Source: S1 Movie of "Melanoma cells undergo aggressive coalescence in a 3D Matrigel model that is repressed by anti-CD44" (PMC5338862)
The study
The authors embed human melanoma cells, melanoma tumor fragments or normal skin melanocytes in a 3D Matrigel gel, image them live by DIC optical sectioning, and reconstruct them over time with their software J3D-DIAS 4.2 to compare their behavior. They also test antibodies against cell surface molecules.

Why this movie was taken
It shows untreated cells that have exited a fragment of a fresh patient melanoma suspended in Matrigel. It is a computer reconstruction, not a direct micrograph: DIC sections (150 through 1500 µm, repeated every 10 min) were outlined automatically and turned into smoothed 3D surfaces. Yellow is a rendering color, not a stain; a yellow object may be a single cell or a group of cells. The single panel shows one region of the gel in perspective over a white grid (spacing not stated). 433 reconstructions cover 72 h. Zero is several days after gelation (the figure legend says four days, the text about seven). No clock or scale bar is visible in the frames supplied.

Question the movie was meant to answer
How do the number, shape, position and arrangement of these cells change over time in a 3D gel?

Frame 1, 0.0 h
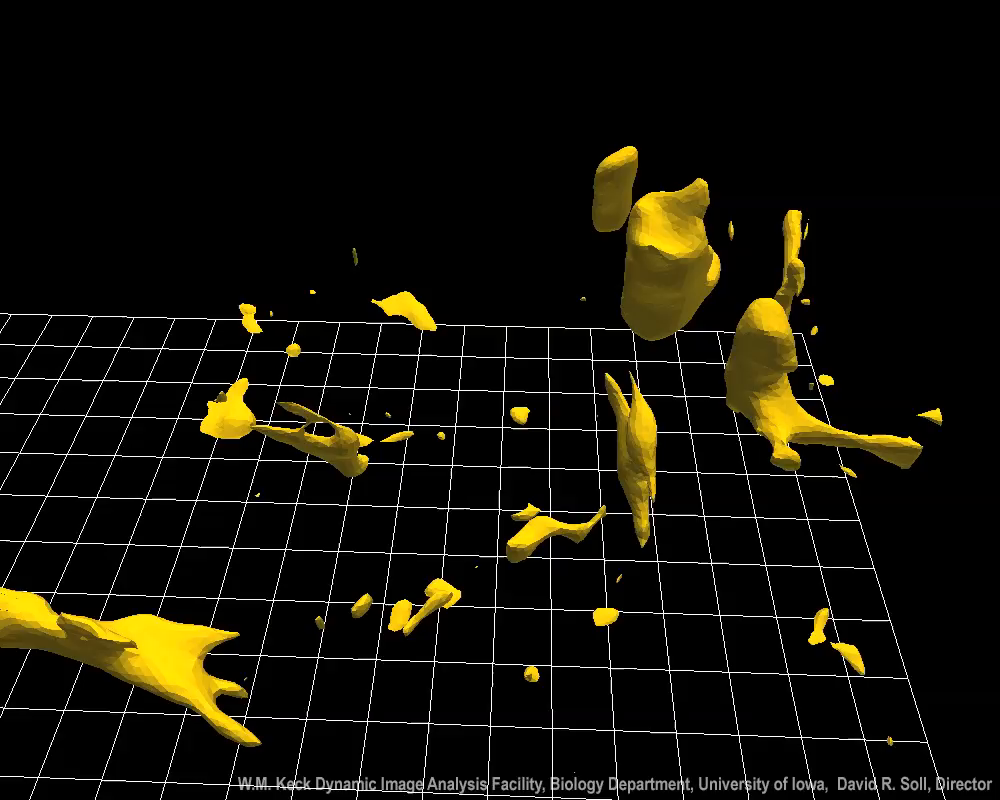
Melanoma cells that have left a patient's tumor fragment are dispersed through Matrigel, a soft basement membrane gel rich in laminin and collagen IV. In other work, such cells grip this matrix through integrins, push out actin-driven protrusions, and pull themselves forward by myosin contraction, squeezing through the gel or loosening it with proteases. They can also divide, and can hold onto one another through adhesion molecules such as cadherins. The untreated gel therefore asks what the cells do by default over 72 h: stay scattered, multiply, or gather together.

Several days after gelation, the population is already dispersed and varied in form. Many small, compact bodies lie apart and are probably single rounded cells, though the tiniest may be debris or cell parts whose thin connections the outlining missed. Others are spindle-shaped or carry tapering processes, and one object holds two arms around an open gap, which suggests cells actively engaged with the matrix or with each other. A few far larger masses, some with long extensions, are probably already multicellular groups, but the smoothed surface hides cell borders. One time point cannot show whether these groups formed by aggregation, by division, or left the fragment together.

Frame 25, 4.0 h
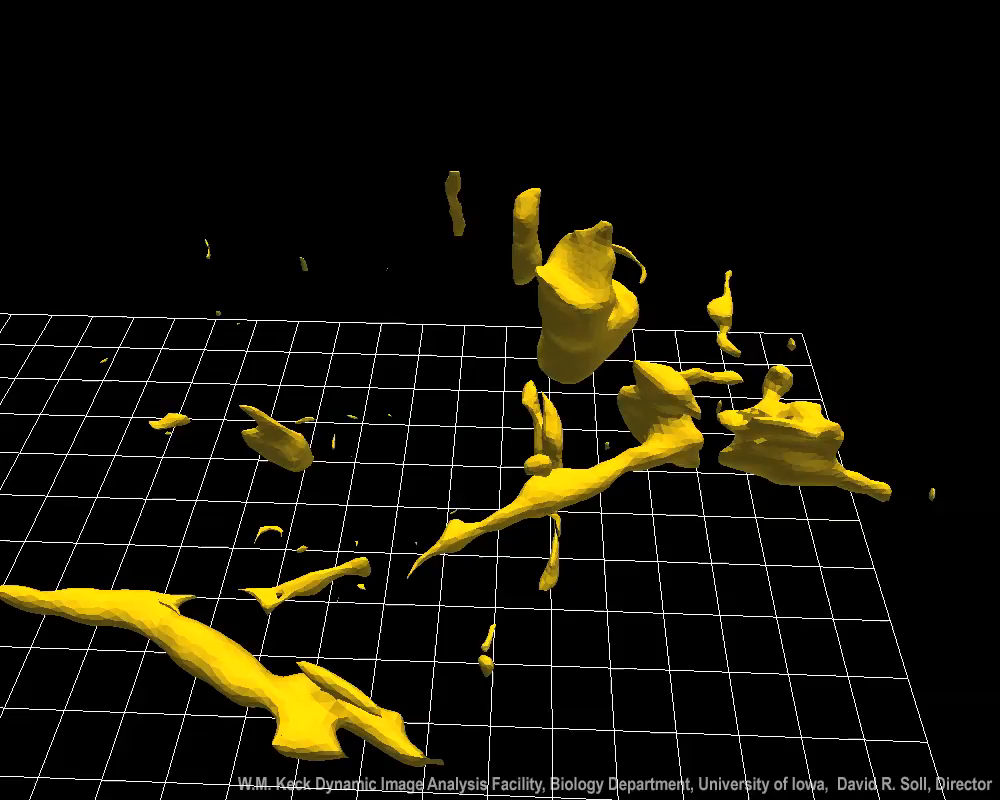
The melanoma cells are linking up, and the links are forming and breaking within hours. By about 2 h the large group nearest the compact mass has extended a pointed process toward spindle-shaped cells in the gel, which reach the other way. By 2.7 h they form one thin, beaded cable, and the beads are probably cell bodies strung along it. The cable's far end then separates, while the stretch nearest the group thickens by 4 h, probably as cells or cytoplasm move along it. The group, after joining a neighbor around 1.3 h, has split in two, so early contacts do not guarantee lasting cohesion.

The foreground group advances and remodels its branched tip, against a drift shared by many other objects that is probably gel movement. The compact mass barely changes shape. Small bodies are far fewer; some may have joined larger groups, though missed outlines could also explain this.

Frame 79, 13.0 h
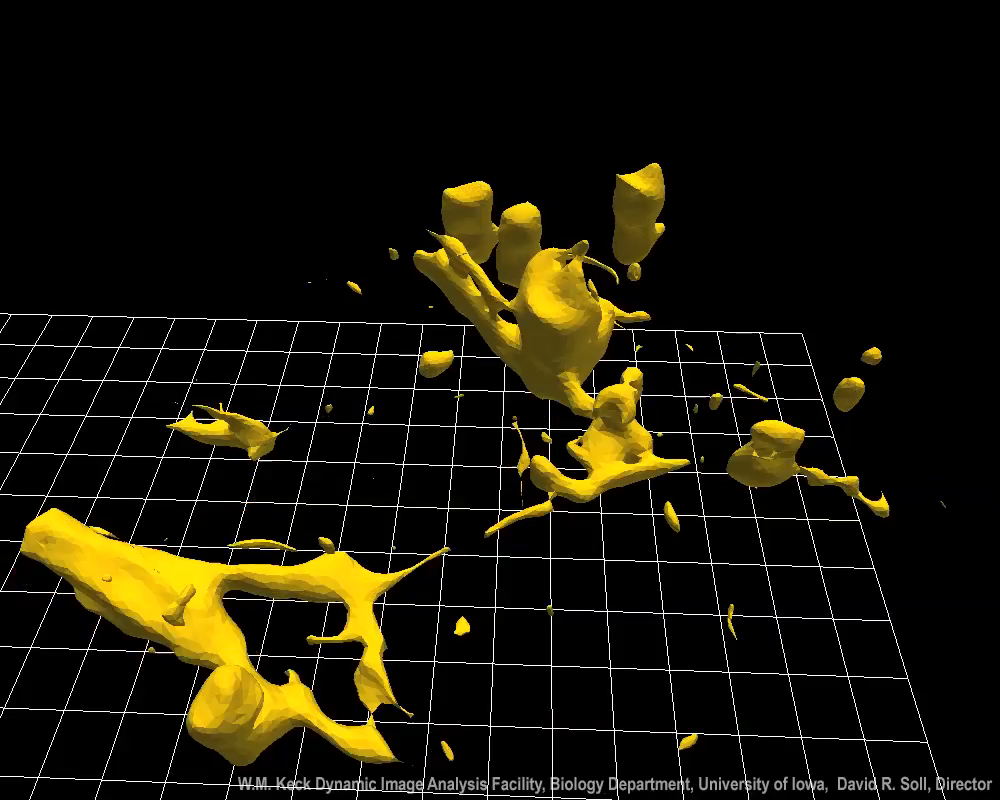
The melanoma cells are now coalescing: thin contacts come first and joining follows, though many links let go again. At 5.5 h a fine process tethers the foreground group to the neighboring spindle-shaped body, which is taken in by 7 h. The old cable's remnant stays separate until about 8 h, then becomes the tip of a new arm. Actomyosin contraction along adhesive contacts probably drew these bodies in. Growth this fast cannot be division alone, though cells may also have entered from outside the reconstructed region.

The compact mass, static earlier, now takes part. Bodies behind it appear to fuse with it around 8 h but stand apart again by 9.5 h. A bridge joins it to the group below from 9 h, is gone by 11.7 h, and is back at 13 h. Elongated cells beside the mass become a side arm, and at 12 h a rod of cells links that arm to the foreground group, briefly joining the two main clusters. By 12.5 h the rod has switched to the group below, and it then parts from the foreground, so first contact does not ensure cohesion. The group at the far side also links to neighbors for a time, then ends smaller. By 13 h two foreground arms nearly enclose a gap.

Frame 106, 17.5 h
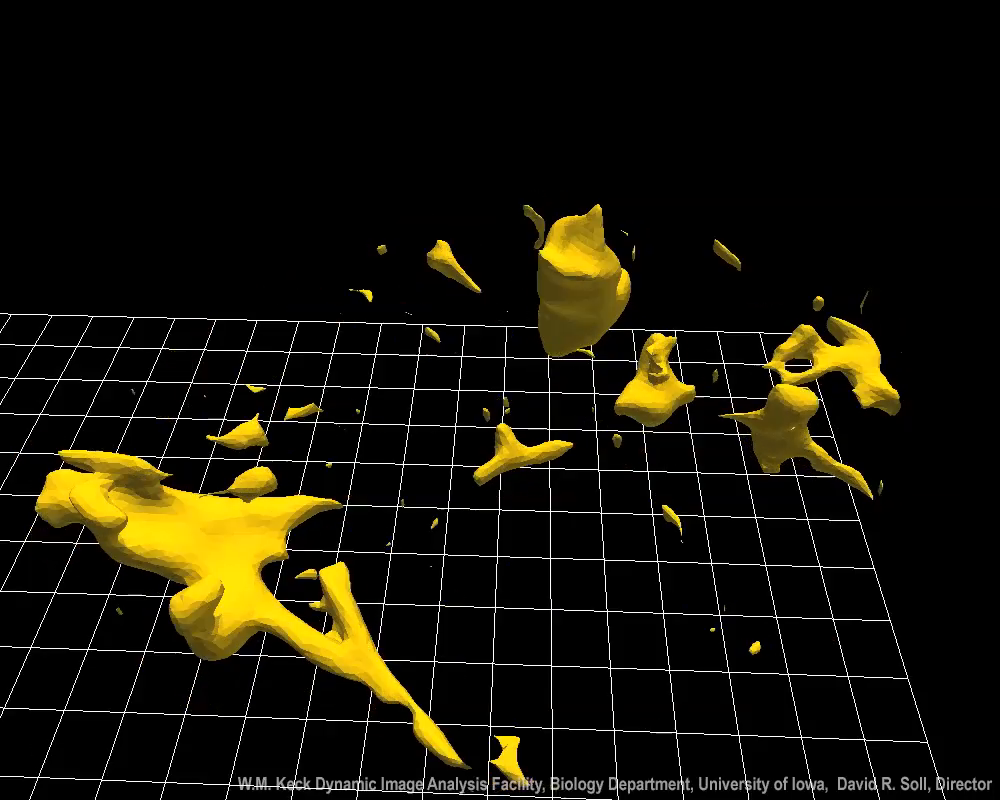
The melanoma cells are still making and breaking contacts, and only some of those contacts become lasting cohesion. In the foreground group, the two arms meet around 13.2 h and part by 13.5 h; a sheet that fills the fork at 13.8 h and is gone ten minutes later is probably an outlining artifact. The fork then fills in from its base over hours, probably as cells crawl or are drawn into the angle by contraction. The tip of the upper arm comes away by 16 h and joins a detached spindle. The lower arm reaches that spindle by a fine thread at 16 h, loses it by 16.5 h, then reconnects as a thick branch by 17.2 h. Cells have thus probably passed from one arm to the other.

Elsewhere, links fail. The compact mass loses its bridge by 13.8 h and its side arm by about 14.5 h. The group below bridges to the far-side group from 13.7 h and also extends an arm toward the foreground group by 16.5 h, but the arm breaks off by 17 h as a three-armed piece, and the bridge is gone by 17.5 h. Contraction outpulling adhesion could explain this. A looped group appears beyond, perhaps partly from incoming cells. The bodies behind the mass dwindle without clear merging; dispersal, departure or missed outlines are all possible.

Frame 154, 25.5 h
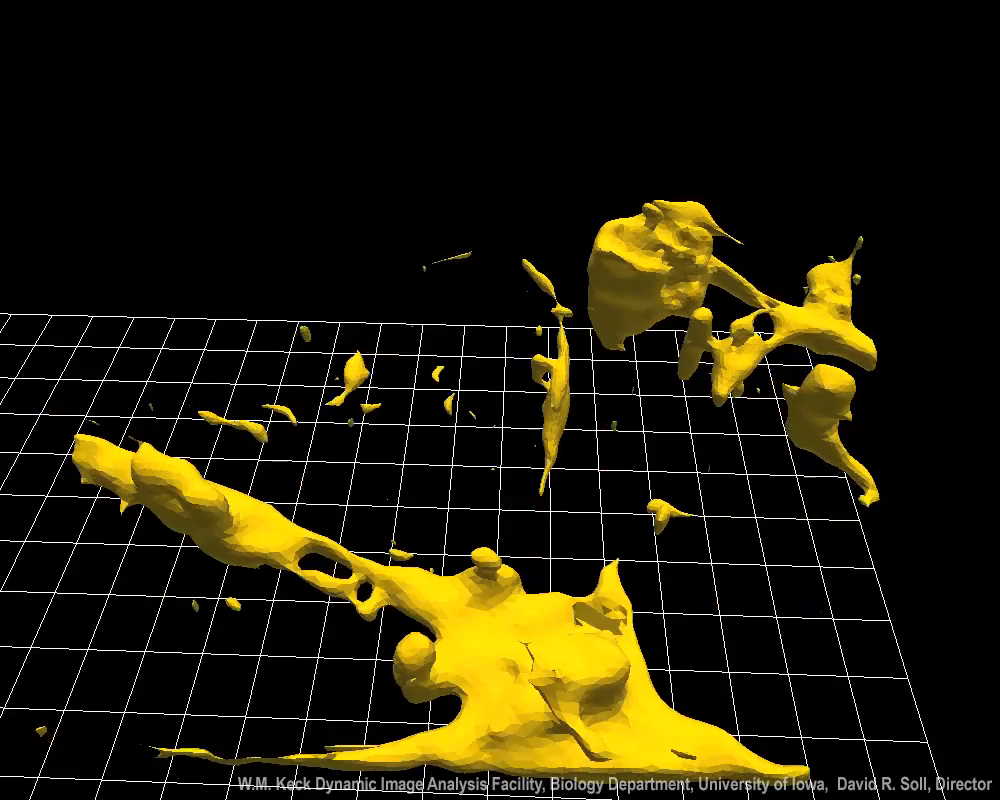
The melanoma cells are now joining groups on a larger scale, through cables that can still fail. In the foreground group, the fork closes by 18.8 h, reopens, and closes again by 19.8 h, while from 19.3 h the long arm holds a growing body at the edge of the region. The arm thickens into a cable, probably a multicellular strand along which cells can move or pull. Between 22.8 and 24.2 h it is lost and the group's middle thins into narrow bridges, while the far body spreads. By 25.5 h a broad sheet has reunited them, with pores left in the neck. So rapid a gain cannot be division; incoming cells are likely, since the sheet ends flat at the region's edge, though outlining may also have changed.

The compact mass rejoins its far-side neighbors by 18.7 h, and from about 20.3 h they extend a long arm toward the foreground group. At 21.7 h this arm and the small bodies beyond it appear to complete a link, for one reconstruction only. The arm then withdraws, and by 25.5 h only a slender bridge holds the mass to its neighbors, as if contraction is again testing adhesion. The legged group nearby stays separate. In the gel between, a sliver seen from about 20 h lengthens into a long spindle by 21.5 h and persists, probably polarized cells not yet incorporated.

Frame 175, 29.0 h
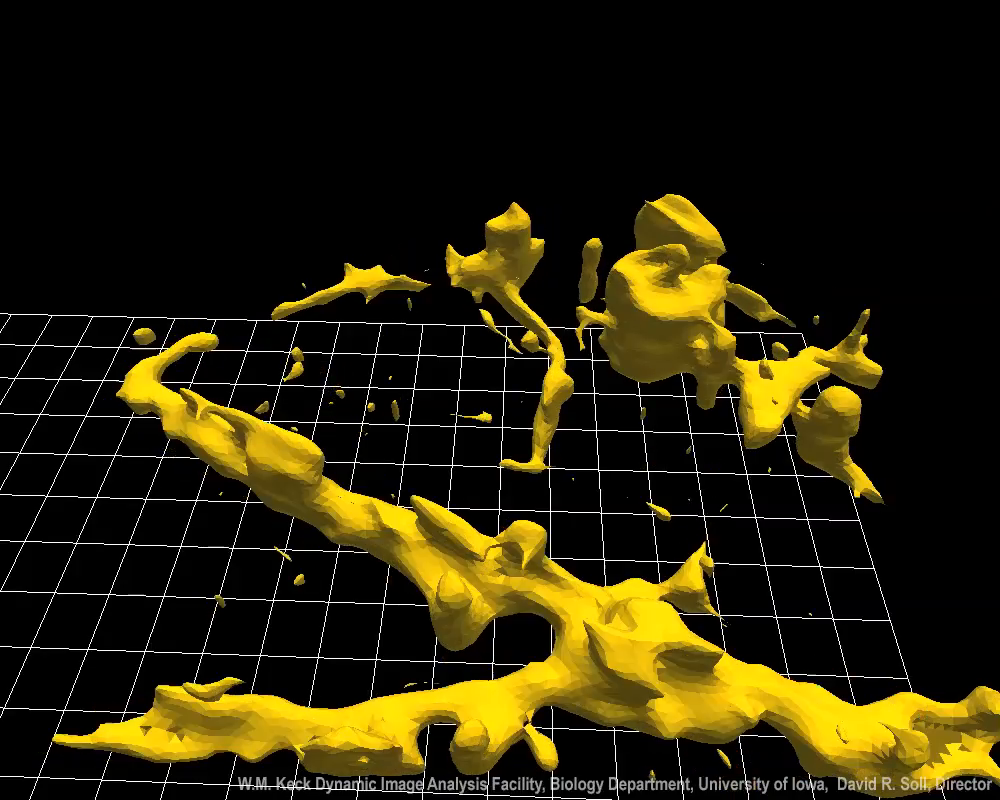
The melanoma cells are consolidating provisional contacts into thick cords, turning the foreground sheet into a branched network. The pores in the neck close by 26 h, leaving a continuous cable, probably because cells spread or moved into the gaps. The threadlike arm along the region's near edge thickens by 27.3 h while the sheet hollows between its arms. This suggests contraction drawing cells into shared tracks, with incoming cells probably adding volume. Rounded lobes and short processes on the cords show that their surfaces are still being remodeled.

The long spindle is no longer isolated: by 27.7 h it joins small bodies gathering at its far end, which enlarge into a lobed group by 29 h. A process links this group to the compact mass at 28.7 h but has parted by 29 h. The cable's tip captures neighboring elongated cells around 27.7 h as a hook; the hook lets go at 28.7 h and is reattached by 29 h, so this contact recovers from a brief failure. The compact mass's bridge widens by 27.8 h, then its upper span breaks, though a lower contact seems to remain.

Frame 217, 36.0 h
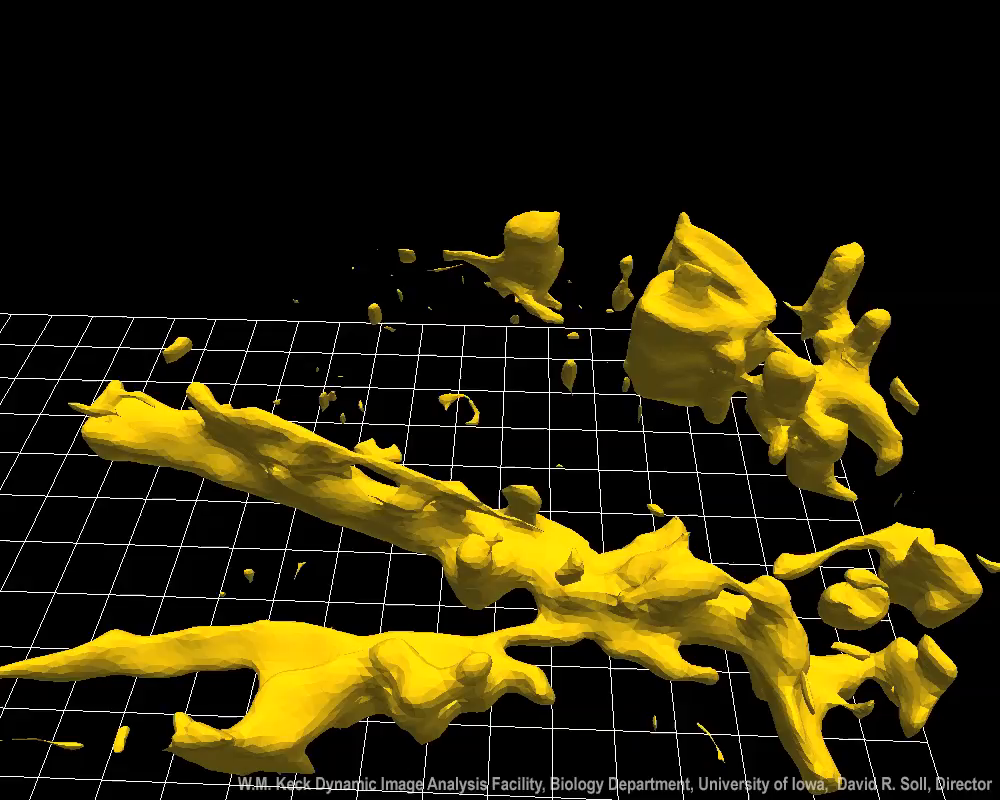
The melanoma cells are compacting strands into thicker cords, and separated pieces can be recaptured. The end of the foreground group's near-edge arm splits by 30.2 h and is a detached spindle by 32.5 h, while the remaining arm becomes a shorter, broader mass. Fine loops span the gap by 34.8 h, and by 36 h the two are continuous again. Contraction probably broke the arm, then protrusions from either side restored adhesion. The long cable broadens as its hooked tip shortens, consistent with cells packing along it. At its opposite end, the cord bends and sheds bodies, one of which is rejoined by 36 h.

Around the compact mass, the three-armed and legged groups have joined, and by 36 h they take in an elongated body that had been separate, apparently still touching the mass. The long spindle and its lobed group join the mass too, through a bridge that comes and goes from 29.2 h, holds from 30.2 to 31.5 h, then fails by 31.7 h. The spindle next shortens steadily and by about 32.3 h is part of the lobed group, which fits retraction toward that group better than missed outlines.

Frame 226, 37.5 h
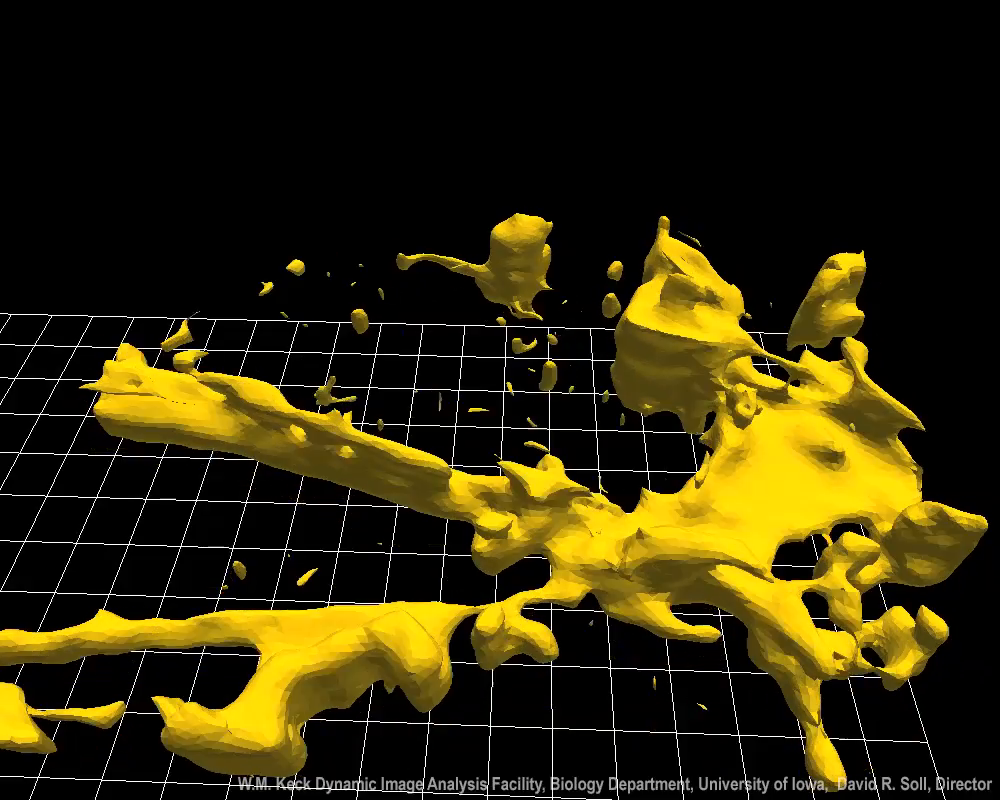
The melanoma cells have bridged the two main aggregates: the foreground network and the groups around the compact mass are now one structure. The bodies shed at the network's end appear to make the first link: they touch the legged group from 36.5 h and connect to both sides by 37 h. The network itself then offers only a pointed ridge and fine processes. A thick cord spans the gap by 37.3 h, and by 37.5 h a broad, dimpled sheet fills it, with a slender strand running to the compact mass. Protrusions probably met and adhered, giving neighboring cells a surface to spread along. Growth within minutes rules out division and seems too fast for migration alone, so cells already there but too thin to outline, or smoothing across gaps, may inflate the sheet. Whether it is stable remains untested.

Cohesion weakens elsewhere. The near-edge mass pinches down to a pointed contact, and its loops to bodies at the region's edge break again by 37.5 h. The finger-like arm behind the legged group has detached.

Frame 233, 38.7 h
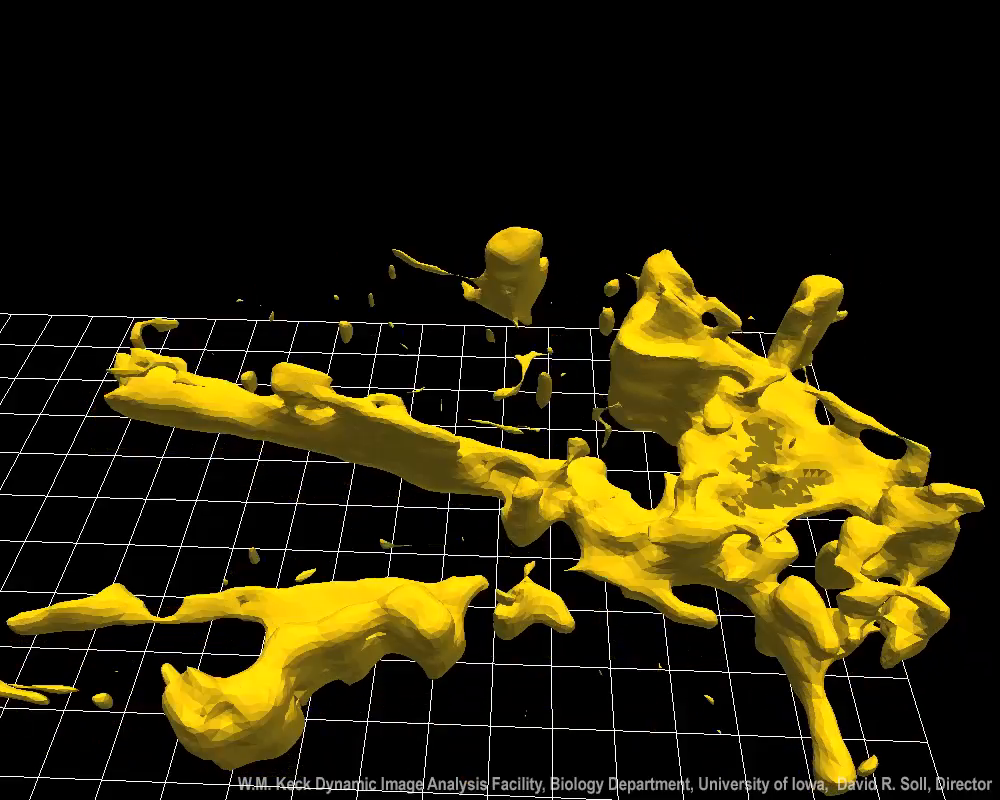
The melanoma cells hold the two main aggregates together through a cord, not a stable sheet. The sheet I described at 37.5 h is gone by 37.8 h and partly back, with ragged openings, at 38.7 h. Cells could hardly spread and withdraw that fast, so it was probably mostly an outlining artifact. The cord beneath it survives and thickens from about 38 h, probably as adhesion holds and cells move along it. The compact mass is more firmly included, with a broad bridge from about 38.3 h, and the detached finger-like arm has rejoined its neighbors since about 38 h.

The near-edge mass moves the opposite way. Its pointed contact with the network fails by 38 h, stranding a small lobed body between them. Its loop to the edge bodies briefly re-forms, then breaks; the remaining arm shortens and pinches to a narrow neck, consistent with contraction outpulling adhesion. The isolated far-side group's long process also thins almost to separation.

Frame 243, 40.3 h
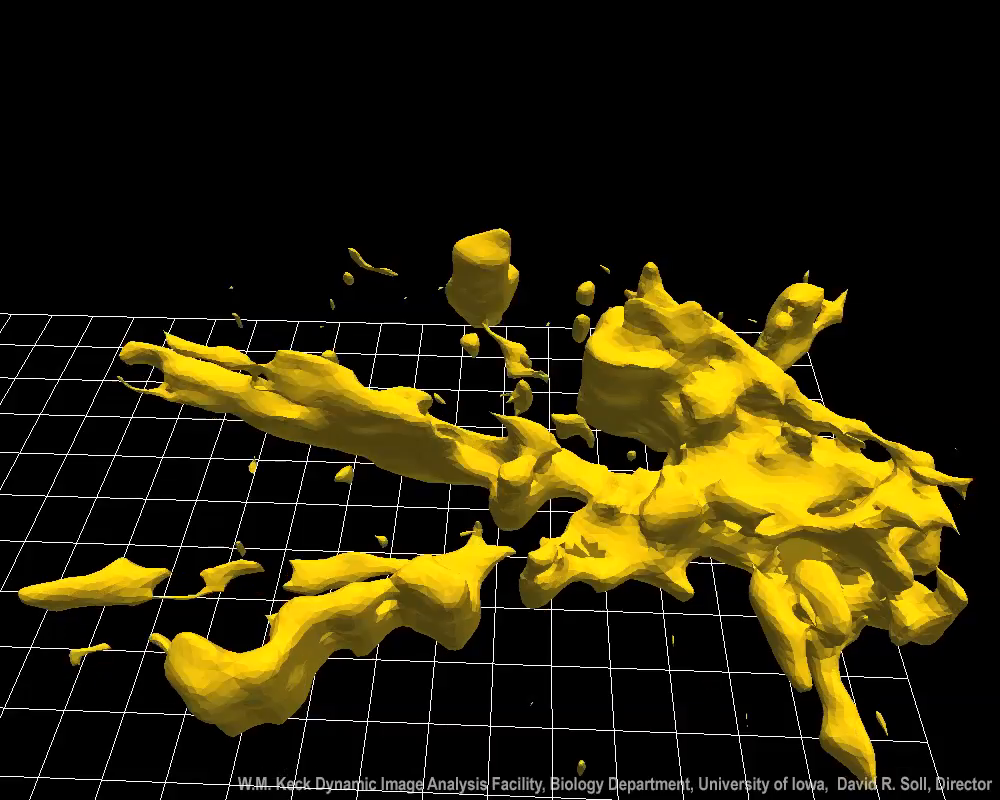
The melanoma cells are enlarging the main network by recapturing nearby bodies, while the near-edge mass sheds its arm. The small lobed body stranded earlier is taken back at about 39.8 h through a narrow neck, which becomes a broad lobe by 40 h. Protrusions probably made the first contact, then adhesion and contraction drew cells in, though the abrupt filling may partly be outlining.

The link between the two main aggregates survives a test: the sheet opens at 39.2 h and narrows to a slim contact at 39.5 h, then a thicker, more continuous junction forms by 40.3 h. The compact mass stays broadly attached throughout, unlike its earlier temporary bridges.

In the near-edge mass, a slit separates the arm from the curved body from 39.2 h. The arm then perforates and breaks into pieces by 40.3 h, consistent with tension exceeding adhesion. The mass's pointed tip now lies close to the recaptured lobe but has not clearly joined it. The isolated far-side group has lost its long process.

